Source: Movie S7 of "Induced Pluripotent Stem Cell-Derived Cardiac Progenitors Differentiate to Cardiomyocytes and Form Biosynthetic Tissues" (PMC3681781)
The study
The authors reprogram mouse embryonic fibroblasts into induced pluripotent stem (iPS) cells, differentiate them, select cardiac progenitors with puromycin (resistance driven by an Nkx2-5 enhancer), and test what these cells become in flat cultures and in three-dimensional engineered tissues.

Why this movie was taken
It is part of the description of the engineered tissues. Dissociated progenitors were mixed into a fibrin/Matrigel hydrogel and set in a silicone (PDMS) mold with hexagonal posts (800 µm long, 200 µm wide), then cultured mainly in serum-free medium. The movie shows a construct after long-term culture, about two weeks according to the text. Single panel. The cells carry a red fluorescent protein under the Myh6 promoter, which marks cardiomyocytes; the red signal is most likely this reporter, though the caption does not say so. Which part of the construct is in view, the frame interval and the scale are not stated; no clock or scale bar is visible in the first and last frames. Many frames are repeats (about 162 of 1008 are distinct).

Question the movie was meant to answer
After long-term culture in the hydrogel, how are the red cells arranged, and what, if anything, does the tissue do during the recording?

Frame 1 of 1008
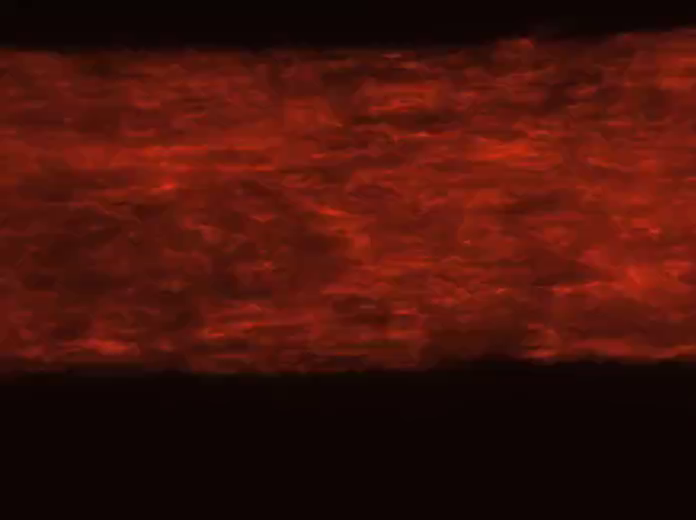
The tissue is a strip of engineered heart muscle, built from iPS-derived Nkx2-5-selected progenitors that have spent about two weeks in a fibrin/Matrigel gel held by PDMS posts. The fluorescence is most likely the Myh6 reporter, so bright cells have probably switched on a cardiomyocyte gene program; it does not by itself show that they have sarcomeres or can contract.

Many reporter-positive cells now lie as elongated streaks along the strip's long axis, packed across its whole width, with patches of rounder or less ordered signal between them. In other engineered tissues, cells pull on and compact the gel while the posts resist, and the resulting tension along the strip aligns them; that probably happened here before filming. Dimmer patches could hold fewer cardiomyocytes, non-cardiac or low-expressing cells, or cells out of focus, since signal from different depths overlaps.

In working cardiac muscle, an action potential spreads through gap junctions, calcium enters and is released from the sarcoplasmic reticulum, and myosin shortens the sarcomeres. Alignment lets these small forces add up along one axis. The recording can test whether these cells shorten, rhythmically and together, or only in isolated patches. A single frame cannot show whether the strip is relaxed, contracted or quiescent.

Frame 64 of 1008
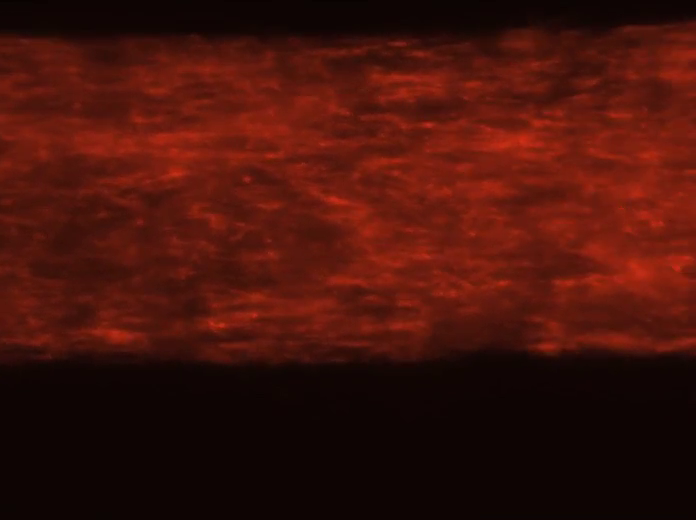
The strip is moving as beating muscle would: the cells in view draw together along the axis and spread apart again about eight times, by up to 2-3%. When they draw together the strip usually widens, by about 1%, as expected of nearly incompressible muscle that thickens as it shortens. Stage drift cannot do this, and tilt should not widen the tissue. A calcium transient in coupled cardiomyocytes, sarcomere shortening and recoil of the tensioned matrix are the likeliest sequence, though muscle outside the view could be stretching the segment between beats.

The strip is also carried. The same cells slide back and forth along the axis, by up to about a cell length, and sway sideways by up to 14% of strip width in one step, often reversing at the next distinct image. One end sometimes swings slightly farther, so the tissue bends or pivots. The streaked arrangement is kept, so cells are not migrating. Medium flow or handling could explain part of the sway.

The tissue looks different in nearly every distinct image, about three frames apart, so its rhythm is probably undersampled. The reporter marks cell identity, not calcium; motion is the only evidence of activity here.

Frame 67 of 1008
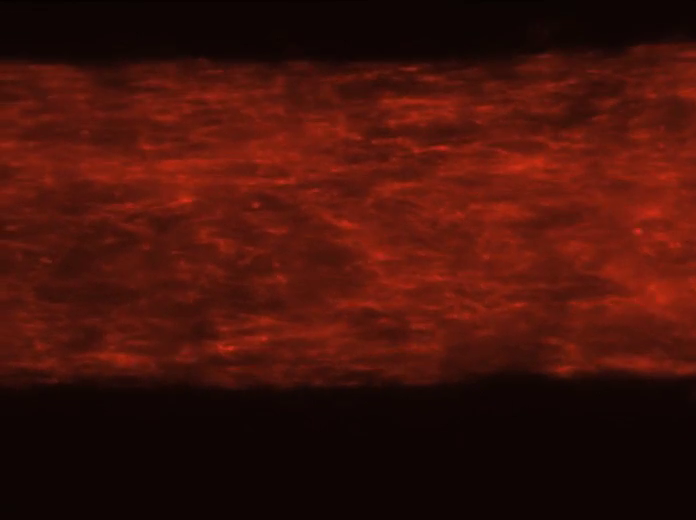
The strip stretches as it moves, which fits a beating muscle better than a passively carried sheet. Between these closely spaced frames, the same elongated cells shift sideways together, but those toward one end of the view slide about three times as far along the axis as those at the other. Cells in the visible segment therefore move apart by roughly 2%, and the strip narrows slightly, by less than 1%. Medium flow or stage movement could add sideways sweep but would not readily produce this gradient along the axis, and the narrowing makes tilt a weak explanation.

This is the lengthening half of the cycle of shortening and lengthening seen so far. It probably reflects relaxation, as calcium is removed and the tensioned matrix recoils, or cells outside the view shortening and stretching this segment. Motion alone cannot separate these.

A rounded cell near the farther-moving end sharpens and brightens, probably by entering focus, so the tissue may also be moving in depth. Reporter expression would not change this fast.

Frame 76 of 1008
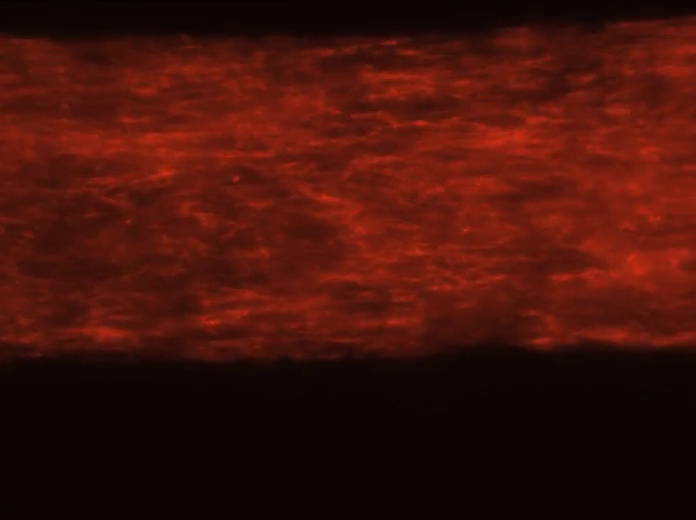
The strip shortens and lengthens once, then jumps as a unit, a pattern that fits twitches of coupled heart muscle. On the first small sideways excursion the cells toward one end are drawn back along the axis, so the segment shortens by about 2%; as the strip returns near its starting place they spread apart again by a little over 1%. Sarcomere shortening followed by matrix recoil would explain this. The brief stillness afterward is one image repeated.

The cells then jump together, sideways by about 8% of strip width and as far along the axis, within one step. This jump is almost uniform from end to end, with little local length change. Probably muscle outside the view drags this segment, but a stage or medium jolt remains possible. Stretch and transport are therefore separable here.

The rounded cell dims on the first excursion, sharpens on the return, and is lost in the jump. It is most likely leaving focus as the tissue tilts or lifts, not changing Myh6 reporter output.

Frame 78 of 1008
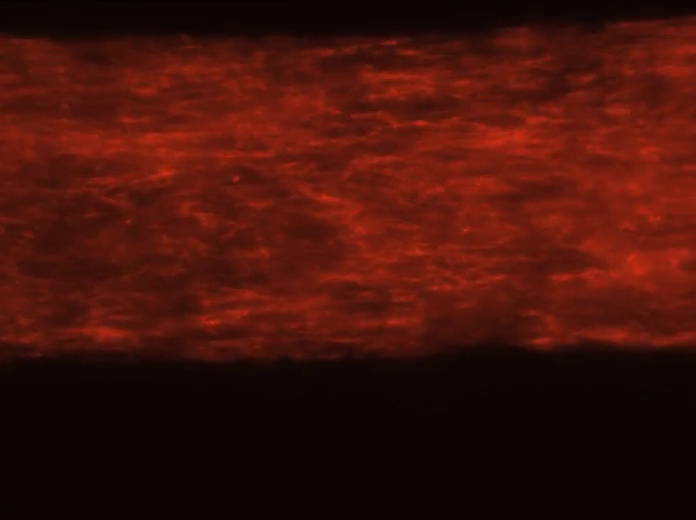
The strip shows no new movement here: the elongated cells, both tissue margins and the streaked reporter pattern keep the same positions and brightness. Because this movie contains many repeated frames, this is one moment shown again, so it cannot be read as a sustained contraction, a relaxed pause between beats or a loss of excitability. It also means that a hold between jumps, including the one I described earlier, gives no reliable measure of how long the muscle rests or how fast it twitches.

A pair of small cells stays sharp among the aligned cells, while the rounded cell I was following beside them remains dim. It is therefore probably still out of focus after the last jump.

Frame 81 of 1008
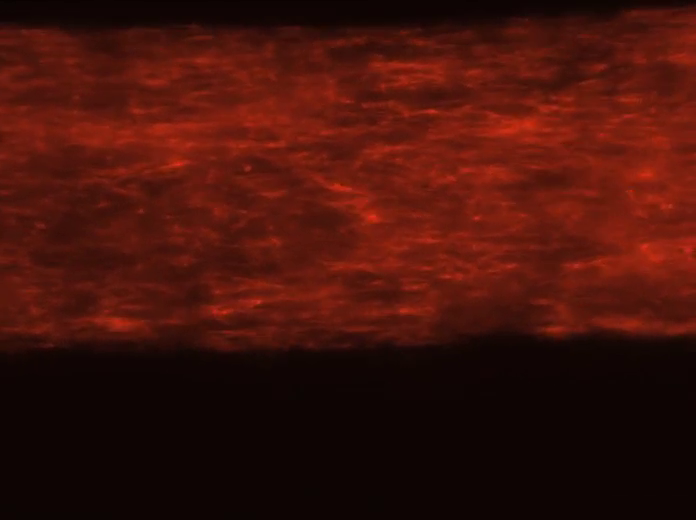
The strip makes one quick excursion and reversal, consistent with a coupled cardiac twitch that both moves and slightly shortens this segment. The elongated cells first slide together along the axis while the strip swings sideways. They then recoil about halfway along the axis, while the sideways swing reverses past its start. Any pause at the end is a repeated image and says nothing about rest.

On the outward stroke, cells toward one end move about a fifth less than those at the other, bringing them roughly 1% closer together; the recoil restores the spacing. The strip widens by about 1% as it shortens and narrows again on the recoil. This small, reversible change fits sarcomeres contracting and then the matrix recoiling, and tilt would not widen the strip. The sideways overshoot may be passive swinging or outside disturbance.

The rounded cell near the less-moving end sharpens at the outward position and fades on recoil, probably crossing focus, so depth motion accompanies the excursion.

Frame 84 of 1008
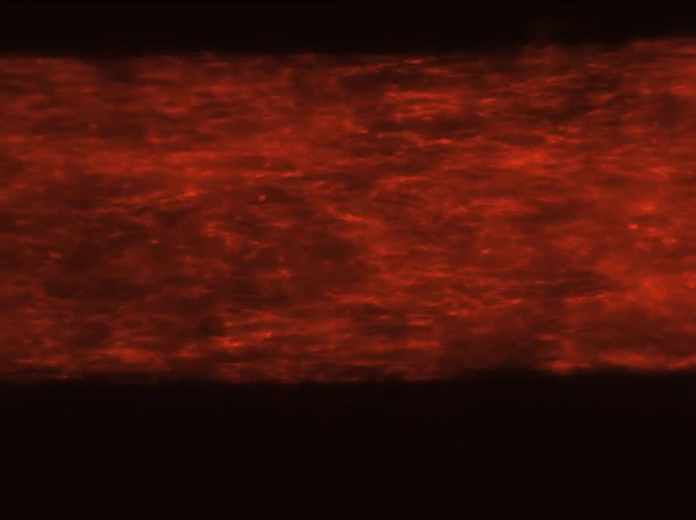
The strip begins another stroke, and this one shows clear local shortening, as expected if cardiomyocytes within the visible segment are pulling. After a repeated image, the tissue moves in a single step. Cells at one end slide along the axis about three times farther than those at the other and in the same direction, so the segment draws together by about 2%. The margins move about 1.4% farther apart, which suits a nearly incompressible muscle thickening as it shortens and argues against tilt.

The sideways swing is larger, about a tenth of strip width, and nearly equal from end to end, so it is mostly whole-tissue displacement, probably from pulling outside the view or outside disturbance. Near the less-moving end, a rounded cell sharpens again, probably the one that sharpened on the previous outward stroke, while other bright streaks blur. The tissue therefore seems to return to a similar depth and shortened state, supporting repeated coupled twitches.

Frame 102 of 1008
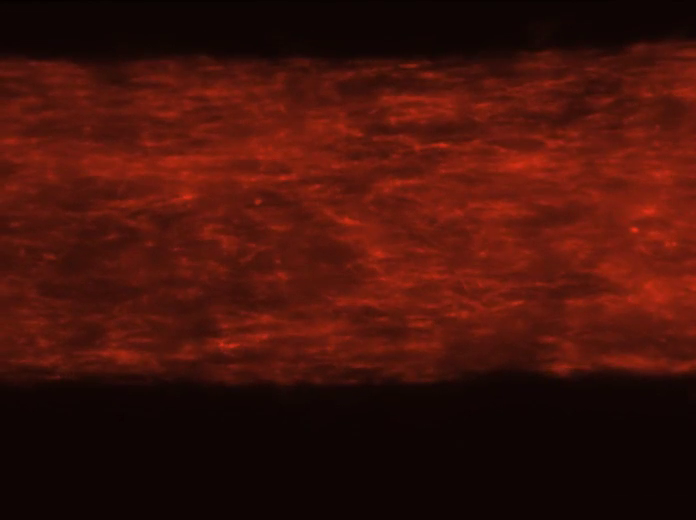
The strip lengthens and shortens repeatedly within the visible segment, good evidence that its own muscle is changing length and not just being carried. In the first step, cells near opposite ends move apart in opposite directions along the axis, by 2-3% of their spacing. Stage drift cannot do that, and a rounded cell stays sharp, so tilt is unlikely. Calcium removal and matrix recoil would explain this as relaxation, though stretching by muscle outside the view is possible.

The strip then swings sideways by about 6% of its width in two steps. On the first, spacing closes by a little over 2%; on the second it opens again as far, giving a full shortening and lengthening in two steps. On the return swing the cells draw together by about 2% once more, probably as sarcomeres shorten again. The last small shift is nearly uniform.

Sideways swing and length change are therefore partly separate. I should correct my last note: sharp focus of a rounded cell does not mark the shortened state.

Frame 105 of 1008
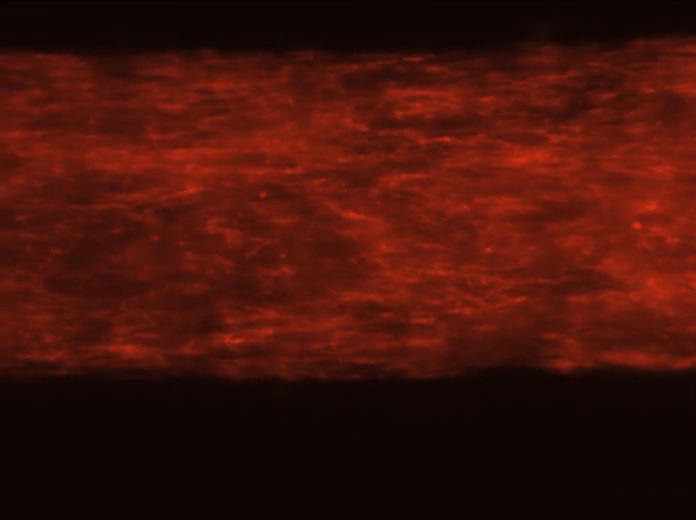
The strip completes one more stroke and return, changing length only slightly on the way out and shortening on the way back. It first swings sideways by roughly a tenth of its width, almost equally from end to end. Cells also slide along the axis nearly together, so any stretch is below about 0.5%. On the return, spacing closes by about 1% and the strip widens by nearly 1%, leaving the tissue close to its starting position.

The length change is small, but the matching rise in width fits muscle that shortens and thickens, and makes tilt a poor explanation. Coupled cardiomyocytes may therefore shorten here while the matrix and tissue outside the view carry the sideways motion. In the previous interval the segment shortened on both an outward and a return swing, so the swing does not mark the beat. One rounded cell fades at the far position and reappears on the return, so the tissue also tilts or shifts in depth.

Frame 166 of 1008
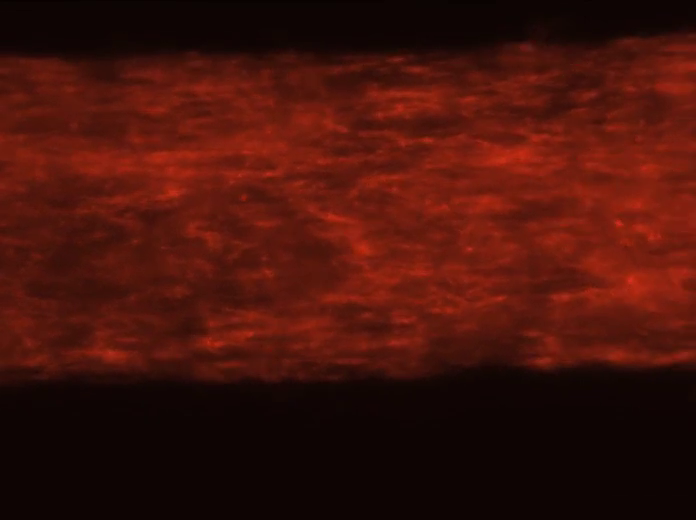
The strip keeps shortening and lengthening throughout this interval, as beating muscle would. Its cells draw together and spread apart at least six times, by up to about 2.5%, with one state often replaced by the other at the next distinct image. When spacing closes the strip usually widens, by up to about 1.4%, and when it opens the strip narrows. It ends near its starting spacing, so the deformation is elastic. Sarcomere shortening in the visible segment probably closes the spacing, and matrix recoil or muscle outside the view reopens it.

The strip is also carried along its axis and swings sideways, by up to about a tenth of its width in one step. These displacements follow the length changes only loosely, and the segment shortens on swings in either direction. The sway is therefore probably driven partly by tissue elsewhere, or by outside disturbance.

Because the strip can pass from long to short between one distinct image and the next, whole beats may fall between images and no rate can be read.

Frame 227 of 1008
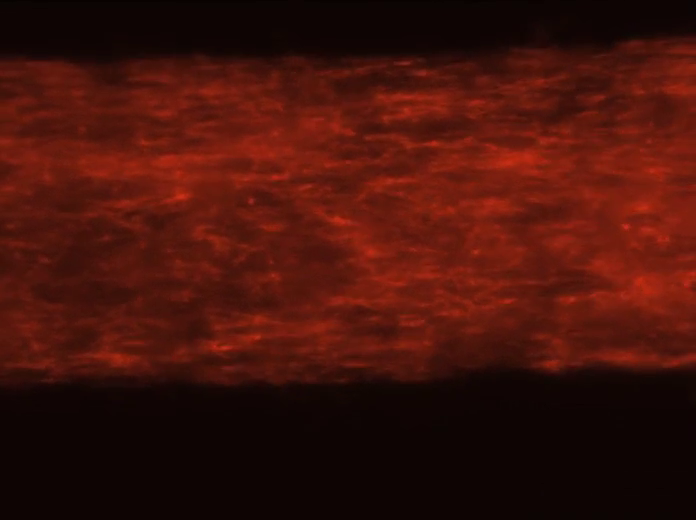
The strip behaves elastically, as beating muscle tethered at its ends would: it shortens and lengthens at least seven more times, by up to about 2.4%, and ends at almost its original cell spacing. It tends to be wider when its cells are closer together, again by about 1% at most. This recurring pairing is hard to explain by stage drift, medium flow or tilt, and fits sarcomeres shortening within the visible segment and the tensioned matrix drawing it out again. Muscle outside the view could also help stretch it.

The strip also slides along its axis, by up to about 8% of its width, and swings sideways, by up to about 9% in one step, without keeping step with the shortening. Similar displacements occur with very different strain. Contraction elsewhere in the strip or an outside push may supply much of the transport, while tension and stiffness decide how far this segment yields.

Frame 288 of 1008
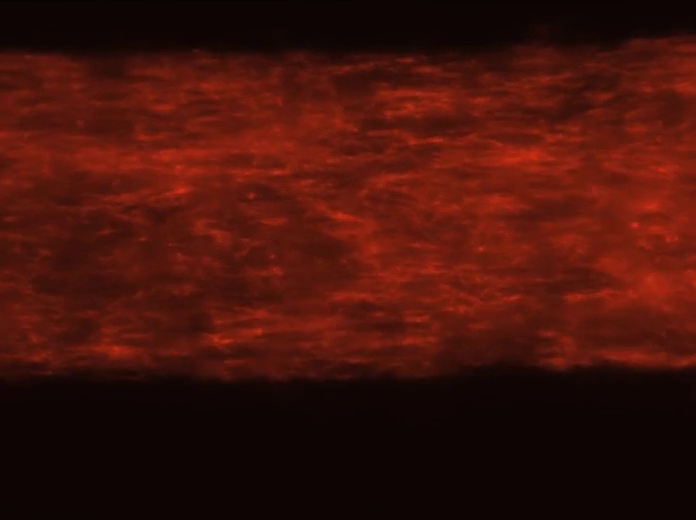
The strip continues to shorten and lengthen, about eight times here and by up to about 2.3%, as expected of repeatedly contracting muscle. It ends on a lengthening step, so it is longer than when the interval began by roughly 1.5%. That difference reflects where in the cycle the last image falls, not muscle slowly yielding to tension. The stretch is spread along the visible segment, with each group of cells displaced in turn from one end to the other. Calcium removal and weaker myosin pull here, or contraction outside the view, could produce it.

Meanwhile the strip makes repeated sideways swings, by up to about 9% of its width in one step, returning after each. These swings show no consistent relation to shortening, so they are probably driven partly by tissue outside the view or by an outside disturbance. Because length and position often change between neighbouring distinct images, no beat rate can be read.

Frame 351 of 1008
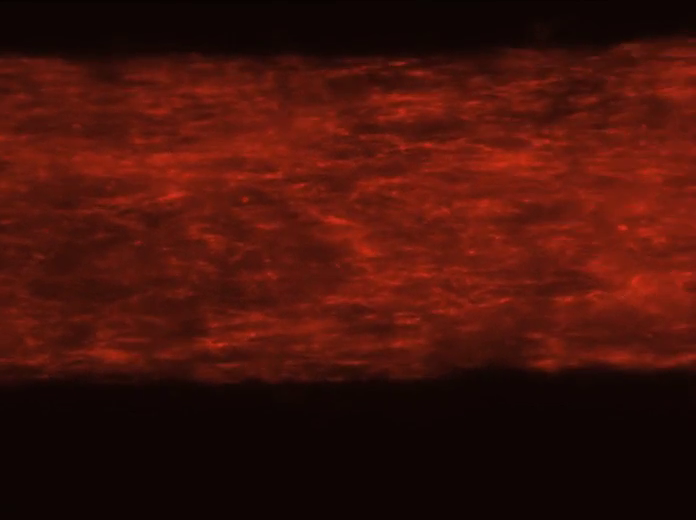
The strip goes on shortening and lengthening, at least six times and by up to about 2.4%, so the stretched state I described last was one phase of a reversible cycle. It ends about 1.5% shorter than it began. Sarcomere shortening within the segment would explain each closure of cell spacing, as would elastic recoil once pull from outside the view eases.

Near the end the pattern changes. Cell spacing stays long in three successive distinct images; between the last two, the strip slides along its axis by about a tenth of its width. It then recoils, and as it does so the segment shortens by about 1.7%, with cells toward one end travelling farther than those at the other. This fits a twitch in which muscle elsewhere pulls first and this segment shortens next or yields as the pull eases.

The sideways sway, up to about 8% of strip width in one step, again does not keep step with shortening. Axial twitching and sideways sway are therefore separable: coupled cardiomyocytes probably drive the first, while tissue elsewhere or an outside disturbance drives the second. Missed motion between images leaves beat speed unknown.

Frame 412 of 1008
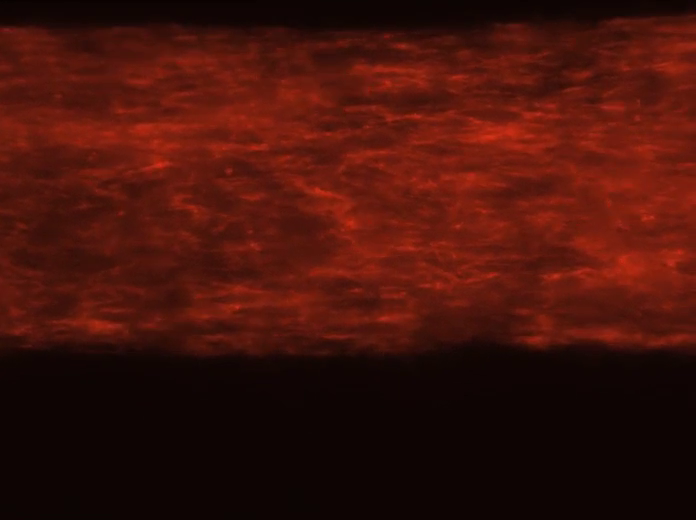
The strip now spends most of its time long, with cell spacing near one value, and shortens only once within the visible segment. It first re-lengthens by about 1% from the shortened state that ended the last interval, then stays within about 0.6% of one spacing and returns several times to almost the same place, which looks like its resting position. About midway its cells draw together by roughly 1% in a single image and spread again in the next, as the whole tissue makes a strong axial stroke of about 8% of strip width and then recoils. Sarcomere shortening in coupled cardiomyocytes, followed by recoil of the stretched matrix, would explain this event. The less frequent shortening suggests slower or missed beats, but motion between images could hide others.

The strip also swings sideways three times to the same margin, by about 5-8% of its width in one step and slightly farther at one end, with a smaller axial slide. Local spacing barely changes in these swings, so they need not be contractions of this segment; tissue elsewhere, medium or stage movement could drive them. Width and alignment are kept, so the tissue pivots without rearranging.

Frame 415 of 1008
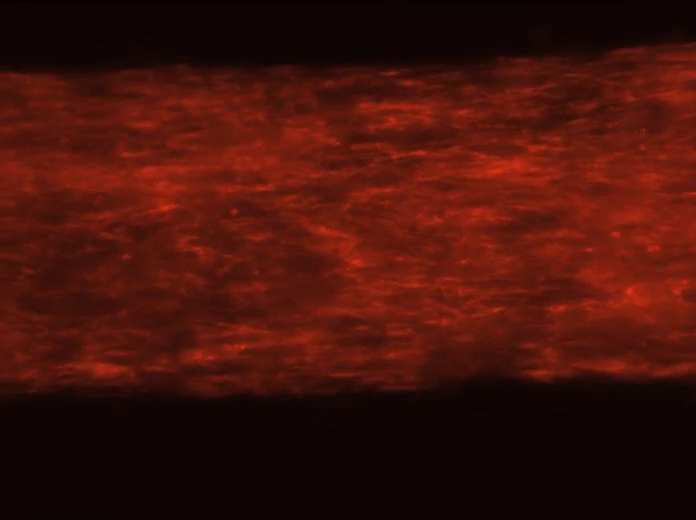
The strip swings sideways as a nearly unstrained unit, so this step looks more like recoil or an outside push than contraction in the visible segment. Its cells move by about 14% of strip width at one end and 10% at the other. Along the axis, cells near both ends slide the same small distance, less than a cell length, so any length change is well below 1%. Width and alignment are kept, and the uneven swing means the tissue pivots or bends slightly.

A rounded cell near the less-moving end, not resolved in the previous frame, sharpens here, suggesting the strip is swinging back to a different depth as well as position. Tension in the matrix and its anchorage could supply the restoring force, but medium flow or a stage disturbance would look similar. This step alone therefore adds little evidence for beating.

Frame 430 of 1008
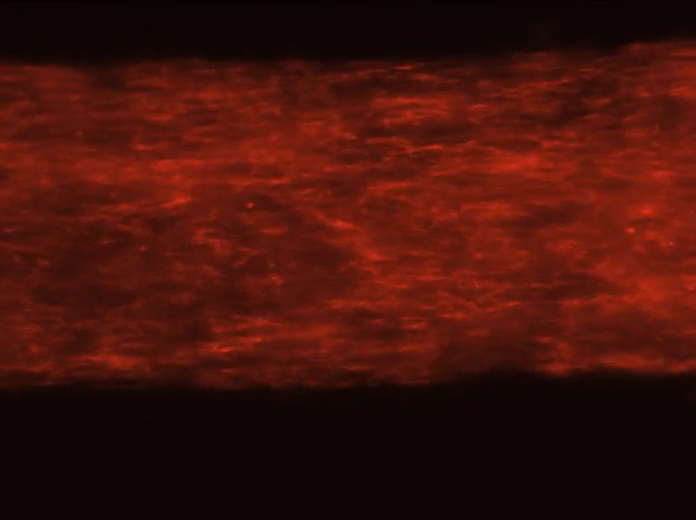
The strip makes a stroke that shortens the visible segment by about 2–3% and then fully releases it, one of the clearer signs here of muscle contracting and relaxing. It first swings sideways by about 5% of its width with little axial travel, and its cells blur. With no further sideways swing, all cells then slide along the axis. Over the whole excursion, the rounded cell toward one end travels about a third farther than the one near the opposite end. Both are sharp at the peak, which weakens tilt as the cause.

On the next step the cells recoil partway, the farther-travelled end recoiling more, and their original spacing returns while the sideways swing reverses. The last two frames are probably repeats.

Sarcomere shortening in coupled cardiomyocytes probably closes the spacing, and matrix recoil as they relax reopens it. Easing of pull from outside the view could do the same. The strip remains displaced along its axis without net strain, so tissue elsewhere or a small stage shift still offsets it.

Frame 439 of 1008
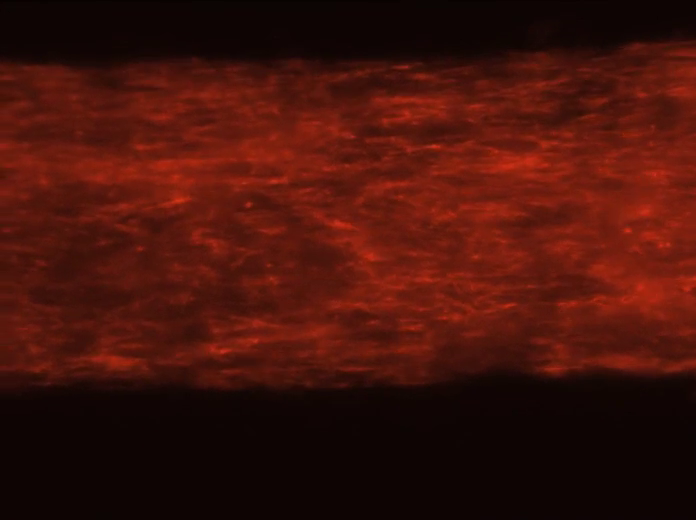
The strip makes two similar excursions and returns along nearly the same path, as expected of a tethered tissue with a preferred resting position. Each time, its elongated cells slide a short distance along the axis while the tissue swings about 5-7% of its width toward the same margin, slightly farther at one end. Each outward movement occurs in a single step. The second goes a little farther along the axis.

The visible segment is mostly carried. The cells near both ends travel almost equally, and their spacing stays within about 1% throughout, so neither excursion is a clear contraction here. Coupled cardiomyocytes elsewhere may supply the pull and tensioned matrix the recoil; muscle here could still contract at nearly constant length.

One rounded cell fades at both outward positions and reappears on each return, while a neighbour stays resolved. Sideways motion and depth shift or tilt thus recur together. Because the same sway also occurs without shortening in earlier stretches, a rhythmic stage or medium disturbance remains possible, and sampling gives no beat rate.

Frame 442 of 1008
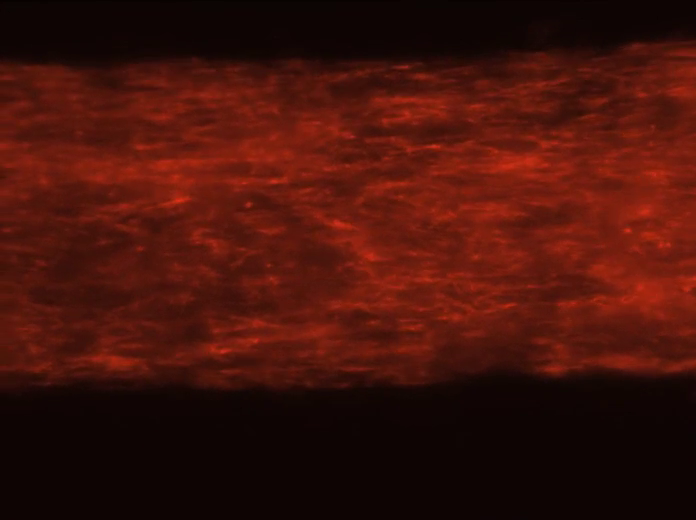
The strip shows no movement here: the elongated cells, the rounded cells and both margins keep the same positions, spacing and focus as at the end of the second excursion and return. This is most likely one moment repeated, so it cannot be read as diastolic rest, a held contraction or a loss of excitability in the cardiomyocytes. The unchanged reporter pattern also adds nothing about calcium or force, because Myh6-driven fluorescence reports cell identity and not activity. The case for recurrent, coupled twitches therefore stays where the last two excursions left it, and any pause between them remains unmeasured.

